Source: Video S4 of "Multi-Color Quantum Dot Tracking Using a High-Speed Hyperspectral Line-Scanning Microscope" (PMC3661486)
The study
The authors build a fast line-scanning microscope that records a spectrum at every pixel, and use it to track single membrane proteins tagged with differently coloured quantum dots (QDs) on living cells.

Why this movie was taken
It tests tracking alongside a second cell structure. A live RBL-2H3 (rat basophilic leukemia) cell, transiently transfected with GFP-actin, carries IgE tagged with QDs of four colours (605, 625, 655, 705 nm) bound to the receptor FcεRI. The text does not say whether crosslinker was added. Left: GFP-actin in normalised gray scale (500-570 nm signal), with localised QDs drawn as blobs coloured by emission peak (colour bar 615-660 nm) and trajectory lines covering the previous 3.7 s for highlighted particles. Right: spectra (photons against wavelength) for GFP-actin and for particles the authors label D (dimer; blue diamond, red square), M1 (yellow star), M2 (red triangle) and M3 (red circle). Acquired at 27 frames per second; clock in seconds; scale bar 1 µm; 34-36 °C.

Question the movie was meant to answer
How do the labelled receptors move relative to each other and to the actin?

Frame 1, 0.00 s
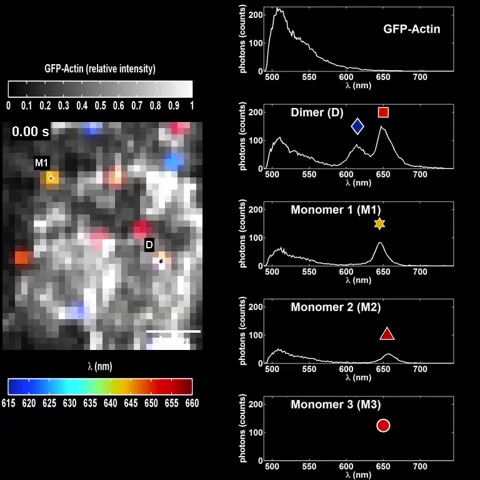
This is a patch of an RBL-2H3 mast cell's membrane, about 3.7 by 4.2 µm, with its high-affinity IgE receptor, FcεRI, and the actin cortex beneath. Each receptor holds one IgE very tightly, so a quantum dot on the IgE reports where the receptor goes. In other work on these cells, resting receptors diffuse in the membrane while actin bundles transiently confine them. Multivalent antigen crosslinks them, which slows them and starts the signalling that leads to degranulation. Whether crosslinker is present here is not stated. The movie asks which receptors travel together, and whether actin shapes their paths.

At the start, about ten labelled receptors or small groups lie scattered over the patch. GFP-actin is uneven, with dense patches beside sparse areas, probably reflecting variation in cortical filaments, although single filaments are not resolved and GFP-actin also includes unpolymerised monomer. M1 lies in an actin-poor area with a single emission peak near 645 nm. D lies by denser actin, and its spectrum carries more GFP signal plus two peaks, near 615 and 650 nm, so two differently labelled IgEs sit within one diffraction-limited spot. That shows proximity only; sustained joint movement would be the evidence for a physical link. No motion can be judged yet.

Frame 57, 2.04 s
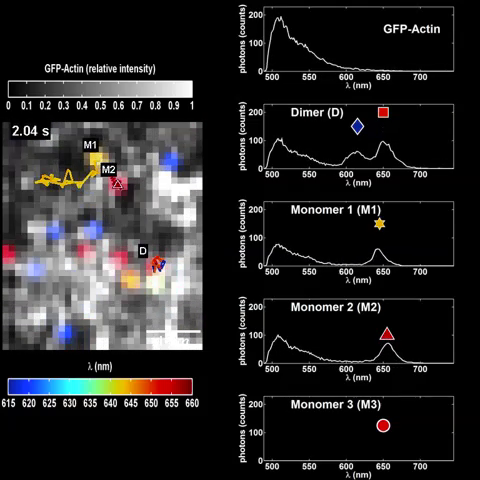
Two kinds of receptor movement have now separated. M1 diffuses freely: after a brief backtrack it wanders about 1 µm, zigzagging through mostly actin-poor cortex and ending roughly 0.6 µm from M2. Its irregular path looks like a random walk and need not mean directed transport.

D's two IgEs stay within about 0.3 µm beside dense actin. Their tracks overlap and both emission peaks persist, which strengthens the case for a linked pair, although two receptors held separately in one small zone could look similar. Linkage, actin corralling or both could explain the restricted range.

M2, a single-peak particle near 656 nm, also moves only 0.2–0.3 µm, near the edge of a dense actin patch, so low mobility alone does not identify a dimer. A shorter-wavelength dot appears beside M2 for part of the interval and is then lost, through departure or blinking, giving no evidence of lasting association. The actin pattern shows no clear reorganisation above pixel noise.

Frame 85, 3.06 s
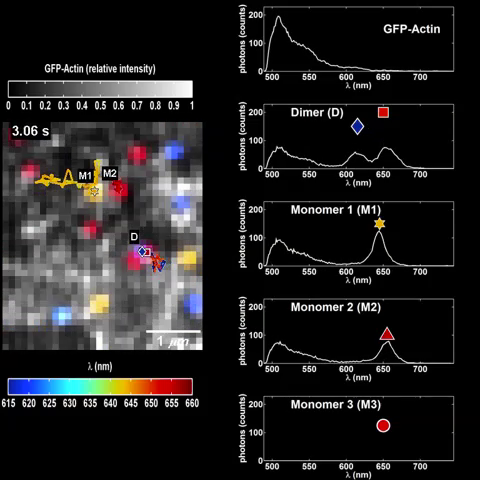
D's two IgEs now leave their small zone together, moving about 0.3–0.4 µm from the dense actin toward a sparser area. Most of this shift comes after about 2.5 s. One or the other dot is sometimes not localised, probably through blinking or a missed fit, but when both reappear they lie about 0.1 µm apart, with peaks near 615 and 650 nm. Two receptors merely trapped in the same corral would be expected to separate on escape, so this favours a linked pair. It also shows that the earlier restriction was not permanent anchoring. Actin may have briefly confined D, but the coarse, flickering actin signal cannot show a barrier opening.

M1 jumps back about 0.4 µm within 0.15 s, then lingers in a smaller area, as a random walk can do. It stays roughly 0.4 µm or more from M2 and keeps its single 645 nm peak, so the two show no binding. M2 barely moves, still without any visible partner.

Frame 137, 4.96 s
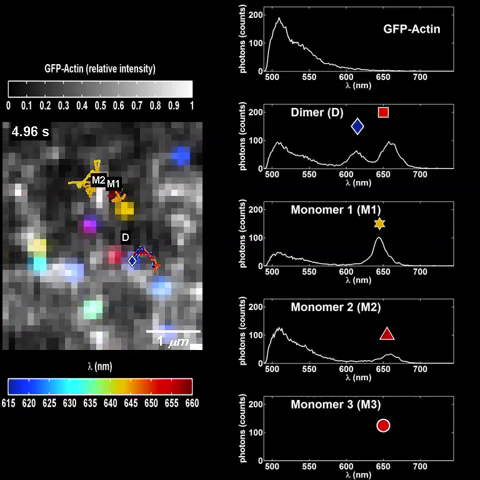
M1 now meets M2 without visibly binding it. M1 crosses about 0.6 µm between roughly 4.0 and 4.4 s, reaches M2's site, stays within about 0.3 µm for some 0.6 s, then probably moves on, since a spot matching its 645 nm emission lies beyond 0.3 µm at the end. While M1 arrives, the light at M2's site peaks near 642–644 nm, which is M1's emission; M2's own 656 nm peak is weak, probably from blinking, so its position is less certain. It is localised again at 4.89 s, in place, about 0.25 µm from M1, so it has not followed. A brief overlap like this is what chance diffusion would produce. It also suggests that whatever slows M2 does not bar M1 from the area.

D lingers until about 4.4 s, then shifts another 0.2 µm or so, extending a curved path through sparser actin. Its two tracks largely retrace each other along this arc, which strengthens the case for linkage over shared confinement. At the end only the 615 nm dot is localised, and a nearby long-wavelength dot may contribute to D's second peak, now near 658 nm, so the last step alone cannot show that the pair moved together. Actin shows no clear matching rearrangement.

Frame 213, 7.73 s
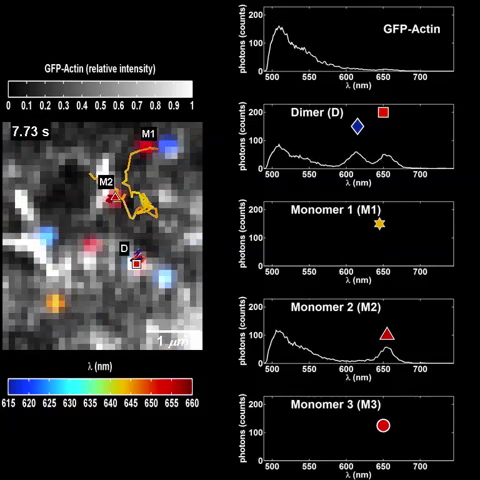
M1 leaves M2 behind, confirming that their meeting was transient. It wanders for about a second in a zone roughly 0.5 µm across, passes within about 0.3 µm of M2 again near 6.5 s without stopping, then completes a run of about 0.8 µm between 6.35 and 6.86 s. Its peak stays near 645 nm until it is no longer localised; blinking, or overlap with nearby dots, could end the track. M2 stays put beside dense actin as its emission recovers, so dimness was not departure. A dot near 630 nm is fitted repeatedly between 5.3 and 7.5 s on the same side of M2, mostly about 0.3–0.4 µm away: probably one blinking neighbour, too far off to be an M2 partner.

D's two IgEs reappear together at 5.40 s after their last step, resolving the earlier doubt, then share a new zone about 0.2–0.3 µm wide. The neighbouring long-wavelength dot draws away while D keeps both peaks, further favouring a linked pair that alternates between pausing and shifting.

Actin now visibly reorganises: elongated, probably bundled streaks sharpen away from D and persist from about 6.4 s. Polymerisation, bundle movement or a membrane fold entering focus could explain this. D's pause has no obvious matching bundle, so actin corralling there remains unproven.

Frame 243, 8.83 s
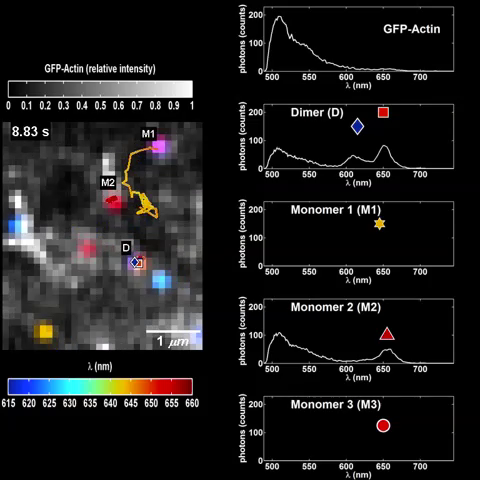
D's two IgEs still hold together in the zone they entered earlier. One dot or the other drops out at times, but both are localised again at 8.83 s, about 0.1 µm apart. The 615 nm peak has weakened while the 650 nm peak has grown; because quantum dots blink independently, this need not mean that a partner left. A neighbouring short-wavelength receptor comes and goes around them without joining their track, which fits selective pairing better than crowding.

M2 remains confined beside the actin streak. A shorter-wavelength dot is fitted again at about 0.3 µm between 8.10 and 8.61 s, on the same side as in the previous seconds, then disappears. A blinking neighbour held in the same area would do this, and it never overlaps M2 closely enough to suggest binding. M1 stays unlocalised. Another receptor, near 643 nm, roams over several tenths of a micrometre, showing that the membrane still permits rapid diffusion.

The elongated actin streaks persist, supporting real structures over noise. GFP photons in the sampled actin region rise by roughly a quarter, so the streaks are not losing actin there; more filaments in the bundle, or a fold coming into focus, could add signal. Short-wavelength dots appear on and beside one streak, but their identities are too uncertain to establish crossing or confinement.

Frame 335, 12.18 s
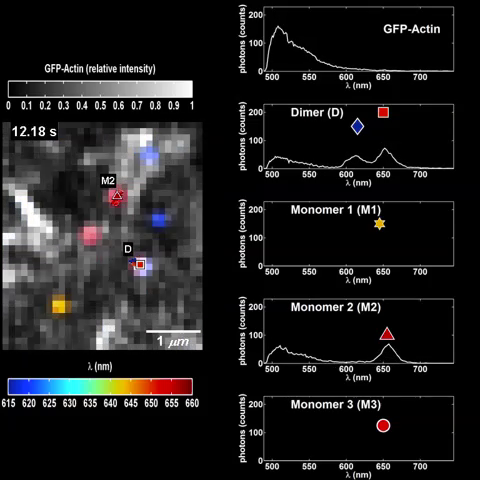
Actin reorganises around M2 without releasing it. The streak beside M2 sharpens into a line nearly 1 µm long, ending at the receptor until about 11.7 s, then loses its sharp edge and becomes a broad, slanting band by 12.18 s. The bundle may be splaying, turning over or moving out of focus. M2 shifts only about 0.1 µm, weakening the idea that this one bundle holds it; finer cortex or membrane partners could do so instead. Its peak vanishes near 9.3 s and returns in place, as blinking would produce. GFP photons drop at D and M2, probably partly through bleaching, so normalised brightness cannot measure actin growth.

D's pair passes a blinking test. The 615 nm peak falls to about 20 photons from 9.0 to 9.9 s while the 650 nm dot stays localised for much of that time, then recovers to nearly 60, with the 615 nm dot fitted again in the same spot. A partner that stays put while dark fits a linked pair better than departure and chance return. Both remain confined within about 0.2 µm. At the end only the 650 nm dot is localised; a 615 nm peak persists, but a neighbouring short-wavelength receptor could be contributing. M1 remains unlocalised; its vanishing trail is just the display window expiring.

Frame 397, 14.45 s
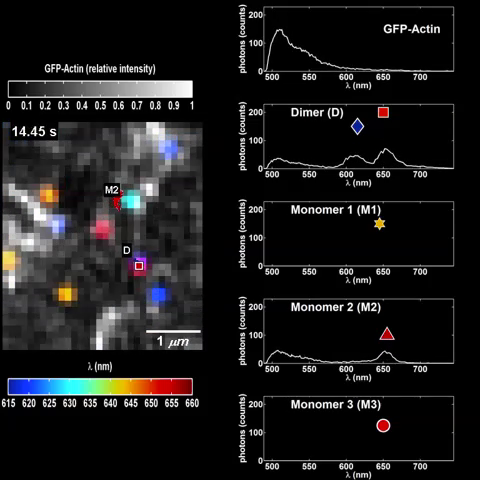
D's pair passes an informative blinking test. At 13.72 s the 650 nm peak almost disappears while the 615 nm peak persists, and by 14.08 s the long-wavelength peak has returned at nearly the same site. A partner that stays put through a dark spell fits continued pairing better than departure and chance return. D's range remains about 0.1–0.2 µm, so tethering to the cortex is still possible too.

M2 shifts only 0.1–0.2 µm before localisation is lost after 13.28 s. Its weak peak near 652–655 nm suggests dimming or blinking rather than escape, although a slow, similarly emitting receptor about 0.5 µm away could contribute. A roughly 630 nm spot beside M2 at the end is too brief to indicate binding.

Actin keeps remodelling: the band by M2 narrows to a line by 13.72 s, then fragments; the distant streak becomes two strands, and another arc lengthens. Bundle turnover, sliding or changing focus could explain this. D does not visibly respond.

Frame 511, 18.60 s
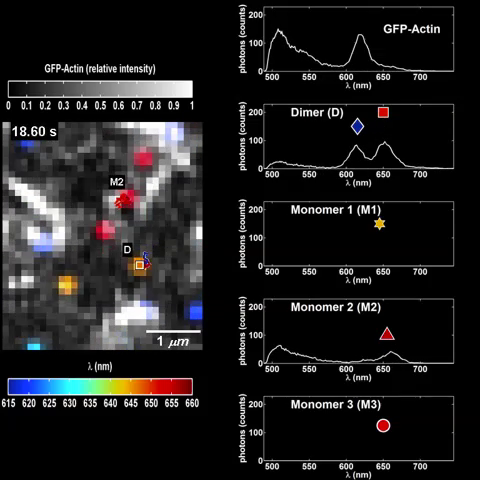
Actin bundles extend while D and M2 stay locally confined. The streak away from D grows a hook at its lower end by about 17.2 s. A diagonal bundle beside M2 reappears by 15.18 s and reaches roughly 1 µm by 18.60 s, and the lower arc broadens. Their growth over seconds suggests polymerisation, bundling or membrane folds entering focus, although normalised intensity cannot measure added actin.

M2 is relocalised in place at 16.49 and 17.95 s, supporting blinking as the earlier loss. Nearby 630–645 nm localisations come and go, without evidence of stable binding.

D stays within about 0.3 µm in sparse actin, so these visible bundles are unlikely to form its cage; finer cortex could. Both its peaks persist, supporting continued pairing. Its final apparent intermediate wavelength probably reflects one fit blending two dots, though a short-wavelength neighbour seen at 17.95 s may have contributed. The late 620 nm peak in the GFP-actin spectrum probably means a labelled receptor entered that sampled region, not actin binding.

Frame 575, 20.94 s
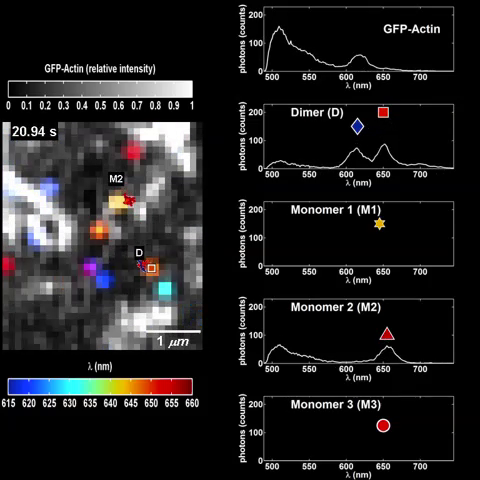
The actin bundle away from D curls into a nearly closed loop while both labelled receptor sites stay put. Its hook turns back on itself by about 19.4 s, and by 20.94 s it surrounds an actin-poor centre, roughly 0.7 µm across overall. A bending bundle, new polymerisation or a curved membrane fold could produce this. Short-wavelength receptors appear along and inside the loop, but their interrupted localisations cannot show trapping. The diagonal bundle beside M2 stays sharp to 20.57 s, then fades, again without releasing M2.

M2's peak near 655 nm strengthens and it is localised on and off from 19.70 to 20.87 s. At the end the peak remains, but the fit lies closer to 640–645 nm, perhaps blended with a neighbour, since a shorter-wavelength dot is fitted beside it at 19.70 and 20.72 s.

D's two IgEs stay within about 0.3 µm. The 650 nm peak roughly doubles, then falls, while the 615 nm peak changes little, so one dot's emission is fluctuating and the pair has probably not separated. The drop in the 620 nm peak within the GFP-actin spectrum fits a blinking or moving receptor.

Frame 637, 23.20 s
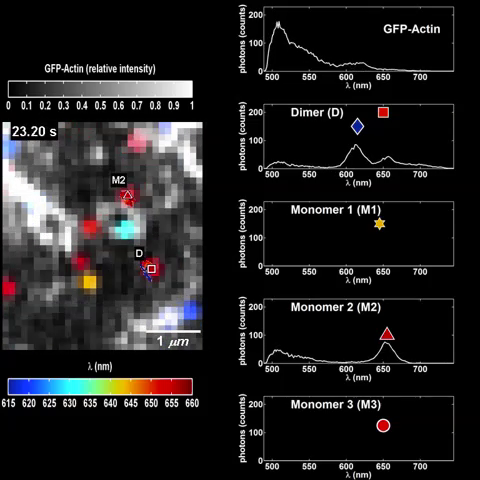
D's pairing becomes harder to judge, although its receptors stay in the same small area. Both IgEs are localised almost together at 21.30 s, when the 650 nm peak surges to about 160 photons. From about 22 s that peak collapses to roughly 30–45 photons while the 615 nm peak persists. The 615 nm track makes a short excursion of about 0.2 µm beyond the cluster during this weak spell, so joint motion cannot be checked. By 23.20 s the weak long-wavelength peak lies nearer 656 nm: the same dot may have shifted spectrally as it blinked, or a neighbouring receptor may be contributing. With the 650 nm peak this low, a faint shoulder of about 10 photons near 700 nm stands out. M2's single dot shows no such tail even when bright, so an IgE carrying the 705 nm dot probably lies at or near D, as a neighbour or a third member.

M2 dims at 21.30 s, then is localised again in place with its peak near 655 nm, supporting a temporary blend behind the earlier 640–645 nm fit. A similarly emitting receptor about 0.9 µm away also barely moves, so slow single-peak receptors are not unique to M2.

The actin loop widens its rim but keeps its hollow centre to 23.20 s, although the gap is only two or three camera elements wide and flickers. A lasting hollow fits a bent bundle or a membrane fold better than noise. M2's diagonal bundle fades without releasing the receptor.

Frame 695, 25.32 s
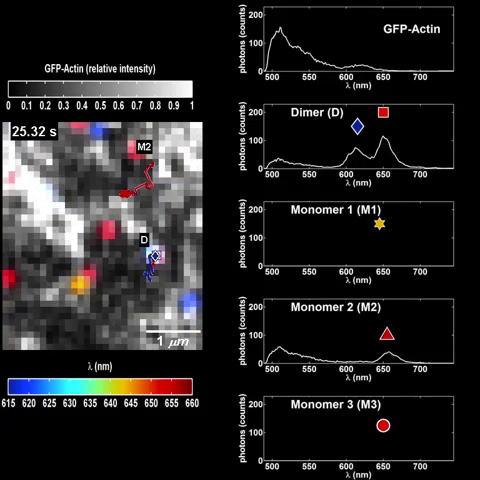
M2 breaks out of the site that held it for over 20 s. It stays in place until about 24.6 s, then moves 0.2 µm by 24.66 s, 0.5 µm by 24.88 s and 0.7 µm by 25.03 s, leaving its old position empty. A similarly emitting neighbour is still separately visible at 24.88 s, so the escape itself is not a mix-up. It heads toward denser actin, so its former restriction was not permanent anchoring; release from a cortical obstacle or a membrane partner is possible. After that only one such spot is seen as M2 nears the neighbour's place, so its last steps are less certain, and at 25.32 s it is not localised.

D's pairing looks firmer again. Both IgEs shift together about 0.2–0.25 µm between 23.20 and 25.32 s, nearly coinciding at 24.15, 24.37 and 25.32 s, and the 650 nm peak has recovered. A short-wavelength dot lies about 0.3 µm from D between 23.57 and 23.93 s, while mixed signal at D suggests a neighbour rather than a departed partner; such a neighbour may also explain the earlier 615 nm excursion.

The actin loop keeps its hollow until about 24.5 s, then fills and opens on one side by 24.66 s, just as M2 escapes. The two lie about 1 µm apart, so the timing may be coincidence.

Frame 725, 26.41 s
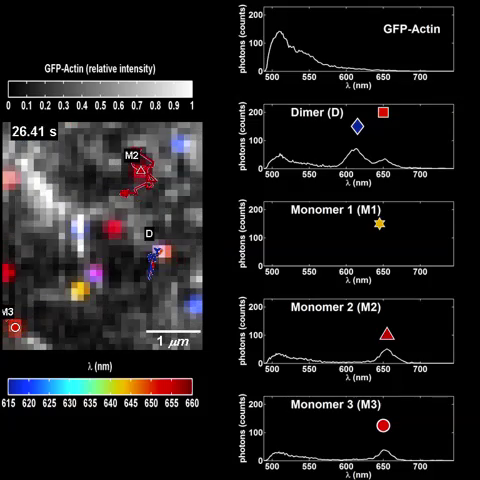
The track labelled M2 wanders instead of settling. It reaches the edge of its new area by about 25.5 s, doubles back, crosses over and turns again, exploring roughly 0.4–0.5 µm in a second without returning to its old site. Its single peak stays near 655 nm, but at 25.53 s it sits where the similarly emitting neighbour had been, and only one spot had been visible while it approached. The two could therefore have been exchanged, and part of this excursion may belong to the neighbour. If it is M2, this looks like local diffusion after release, not directed travel toward actin.

D's two IgEs creep on together by about 0.15–0.2 µm, localised close to each other at 25.75 and 26.05 s. The 650 nm peak drops sharply by 25.54 s, partly recovers, then weakens, while the 615 nm peak persists, again fitting blinking. The faint signal near 700 nm is almost gone, so whatever carried it has gone dark or moved off. A short-wavelength receptor about 0.4 µm away appears simultaneously with D's 615 nm dot, supporting the neighbour explanation.

M3, a single-peak receptor near 650 nm, moves in from the field's edge from about 25.9 s, shifting roughly 0.2–0.3 µm.

The distant actin band narrows, leaving a thin spur at its end with a short-wavelength receptor alongside; bundle remodelling or a fold leaving focus could explain this, and attachment is unproven.

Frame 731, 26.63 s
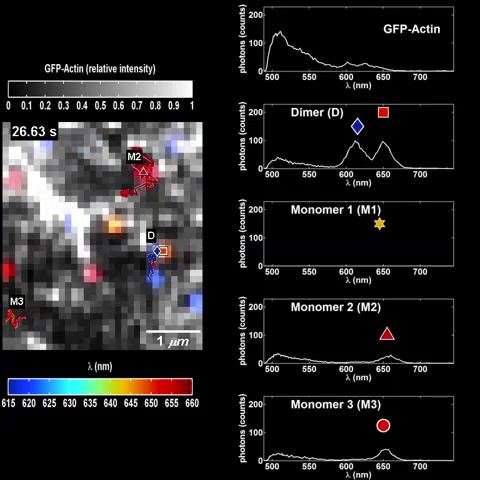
D's two IgEs come back into view together, in place: the 650 nm peak recovers from about 30 to 100 photons within 0.07 s, and by 26.63 s both dots are localised about 0.1 µm apart. So rapid a return at the same site again fits blinking by a partner that never left. A separate short-wavelength receptor about 0.5 µm away is visible while D keeps both peaks, supporting a neighbour over a departed partner.

M3 is mobile, moving about 0.25 µm farther into the field in 0.22 s, as free diffusion could produce. M2 stays within about 0.1 µm, brightening then dimming. A similarly emitting spot appears briefly at the far end of its recent track while M2 is still localised, so two such receptors share this area and either could carry the M2 label.

The distant actin band's apparent widening reverses within single frames, so it shows no remodelling. Small 600–625 nm bumps in the GFP-actin spectrum probably come from labelled receptors in the sampled region.

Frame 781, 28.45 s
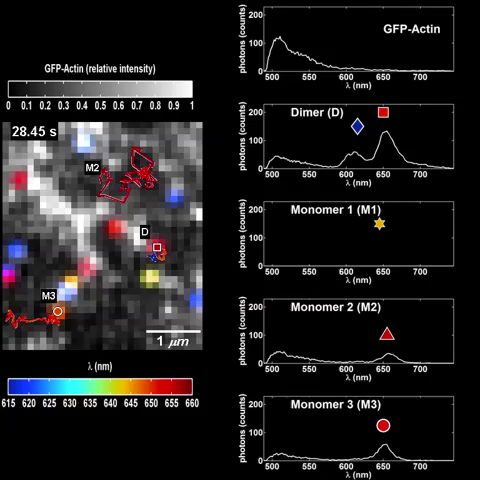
M2 goes on wandering and passes close to its old trap without being caught again. It drifts back to within about 0.2 µm of that site by 27.58 s, then covers roughly 0.5 µm to reach an actin-poor area by 27.87 s. Whatever held it for 20 s was probably a transient partner or a cortical barrier that has since changed, though one pass is weak evidence. Its 655 nm peak is strong on arrival, then dims, so its last position is less certain.

M3 diffuses freely through sparse actin, covering about 0.6 µm by 27.29 s. Its peak nearly vanishes at 27.58 s and returns nearby, as blinking would produce, and then it slows.

D shifts only about 0.1 µm, its two dots localised together at 27.29 and 27.58 s. Its 650 nm dot dims, then surges to about 180 photons, while a weaker 615 nm peak persists. Only the long-wavelength dot is localised at the end, so joint motion cannot be checked.

A bright actin strand now appears within about 0.5 µm of D, between it and a slow long-wavelength receptor, rising from the field's average level near 26.5 s to about 1.7 times that by 28 s. New filaments, a sliding bundle or a fold entering focus could make it. D was already slow before it formed, so this strand did not create the confinement.

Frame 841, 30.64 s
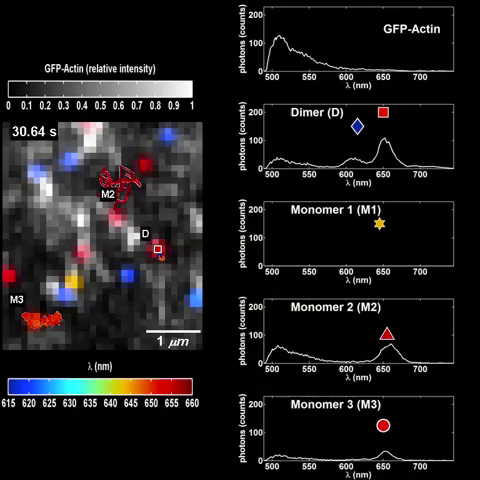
M2 and M3 keep diffusing while D stays in place. M2 vanishes near 29.18 s, is relocalised by 29.55 s, then covers about 0.5 µm in each of the next two 0.37 s steps. It comes within about 0.25 µm of a similarly emitting receptor, then leaves without binding. That neighbour lies within M2's recent range, so an identity swap during M2's dark spell is possible. M2's trail finally heads toward a long-wavelength receptor near denser actin, but M2 is not localised there.

M3 reverses about 0.6 µm toward the field's edge, mostly retracing its path, as a random walk can do.

D's two IgEs nearly coincide at 28.82 and 29.55 s, settling the last doubt. The 615 nm dot is fitted when the 650 nm dot dims and missed when it brightens, although its peak persists, so many gaps are probably fitting failures rather than departures.

The actin band stays bright until 30.28 s. Its final dimming, with GFP photons nearly unchanged, probably reflects normalisation.

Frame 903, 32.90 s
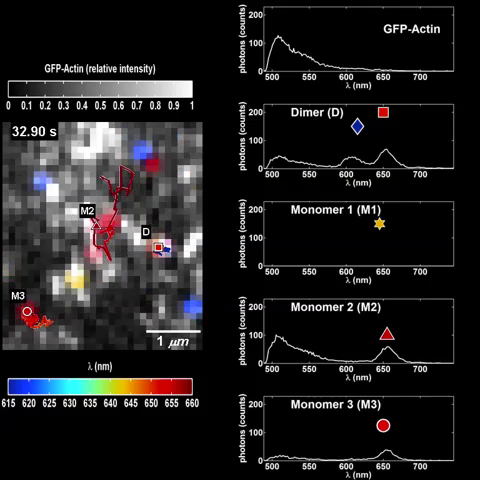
M2 now wanders among slow receptors in denser actin and binds neither of them. At 31.01–31.37 s it overlaps the long-wavelength receptor it was heading toward, and its peak reaches about 90–100 photons, probably from two blended dots. It then moves about 0.5 µm away, passes within roughly 0.3 µm of a second such receptor, and turns back. Both neighbours are still seen at 32.90 s, as expected from chance encounters, although similar emission and M2's gap at 31.81 s permit an identity swap. GFP signal at M2 rises from about 60 to 100 photons while it keeps moving, so dense actin alone does not immobilise it.

M3 lingers within about 0.2 µm, then shifts a similar distance near the end.

D's two IgEs coincide within 0.1 µm at 32.10 s, when the 615 nm peak is strong, supporting continued pairing.

The distant actin band loses about a quarter of its contrast against the rest of the cortex from about 31 s, so here more than display scaling is involved: filaments are probably dispersing, or the structure is leaving focus. The strand beside D stays about twice as bright as the field.

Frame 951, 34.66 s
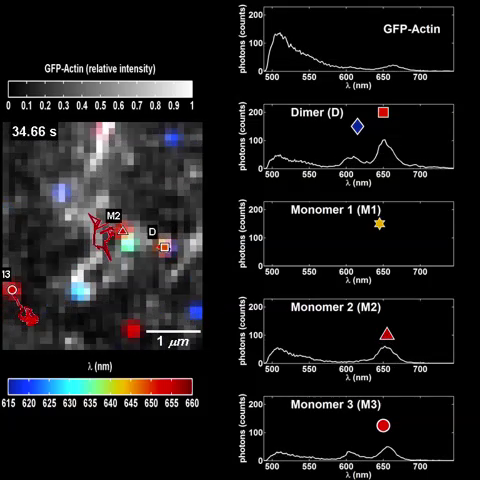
The receptor labelled M2 shifts toward D, but it may no longer be the same receptor. After 33.2 s the track hops onto the position long held by the slow neighbour and is localised there at 33.27, 33.71 and 34.00 s, while another long-wavelength spot remains within about 0.25 µm of M2's 32.90 s position. The peak in its spectrum also moves from near 656 nm to about 650–652 nm. An identity swap explains both; a passing encounter with a spectral fluctuation is the alternative. By 34.36 s the labelled receptor has moved about 0.2 µm nearer D. A roughly 620–632 nm receptor lies within about 0.25 µm of it, too briefly to indicate association.

M3 resumes diffusion, travelling about 0.4–0.5 µm along the field's edge after 34.07 s. A second peak near 603 nm grows in its spectrum, so a differently labelled receptor probably lies nearby; longer joint movement would be needed to call it a partner.

D stays within about 0.1 µm as the long-wavelength dot fluctuates between about 55 and 130 photons. Its short-wavelength peak weakens to about 45 photons and slides from 612 to about 608 nm, so continued pairing is likely but a different neighbour could be adding light.

Actin resolves into narrower diagonal streaks by 34.66 s, suggesting bundling or folds entering focus. A weak 663 nm bump in the GFP-actin spectrum probably comes from a receptor overlapping a bundle.

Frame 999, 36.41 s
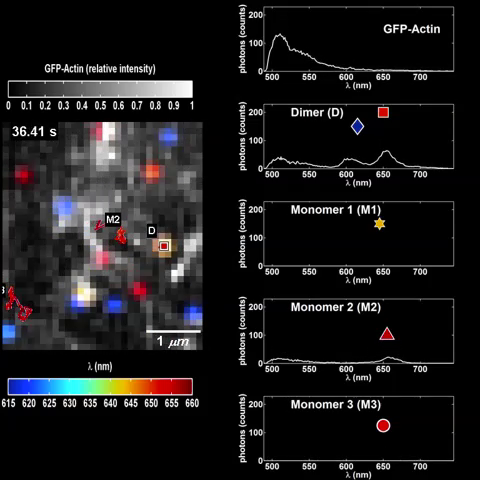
The receptor labelled M2 pauses. From 34.7 to 36.3 s it stays within about 0.2–0.3 µm in sparser actin, its peak near 650–655 nm reaching about 100 photons. Long-wavelength receptors remain visible to its side, one about 0.5–0.6 µm away, so it is separate from them, although which of these is the original M2 is uncertain. The roughly 634 nm receptor beside it is lost by 35.53 s, so again no lasting partner appears. At the last frame it is not localised; its GFP signal falls with its peak, so blinking alone cannot explain the change, and movement of the sampled region may contribute.

M3 travels about 0.3 µm along the field's edge, then is lost by 35.82 s, probably by leaving view. Its 603 nm peak lasts about a second as it moves, making a partner more plausible, though a neighbour remains possible.

D stays put. As its long-wavelength peak dims to about 65 photons, a short-wavelength dot is fitted almost on top of it at 35.82 s, as a lasting pair would show. The short peak now lies near 602–608 nm and is only about 30–48 photons high, bluer than the 612 nm seen for most of the movie. The original dot may have shifted as it aged, or another receptor may have taken its place, so this late pairing is less secure. The actin streak about 0.4 µm from D persists without visibly affecting it.

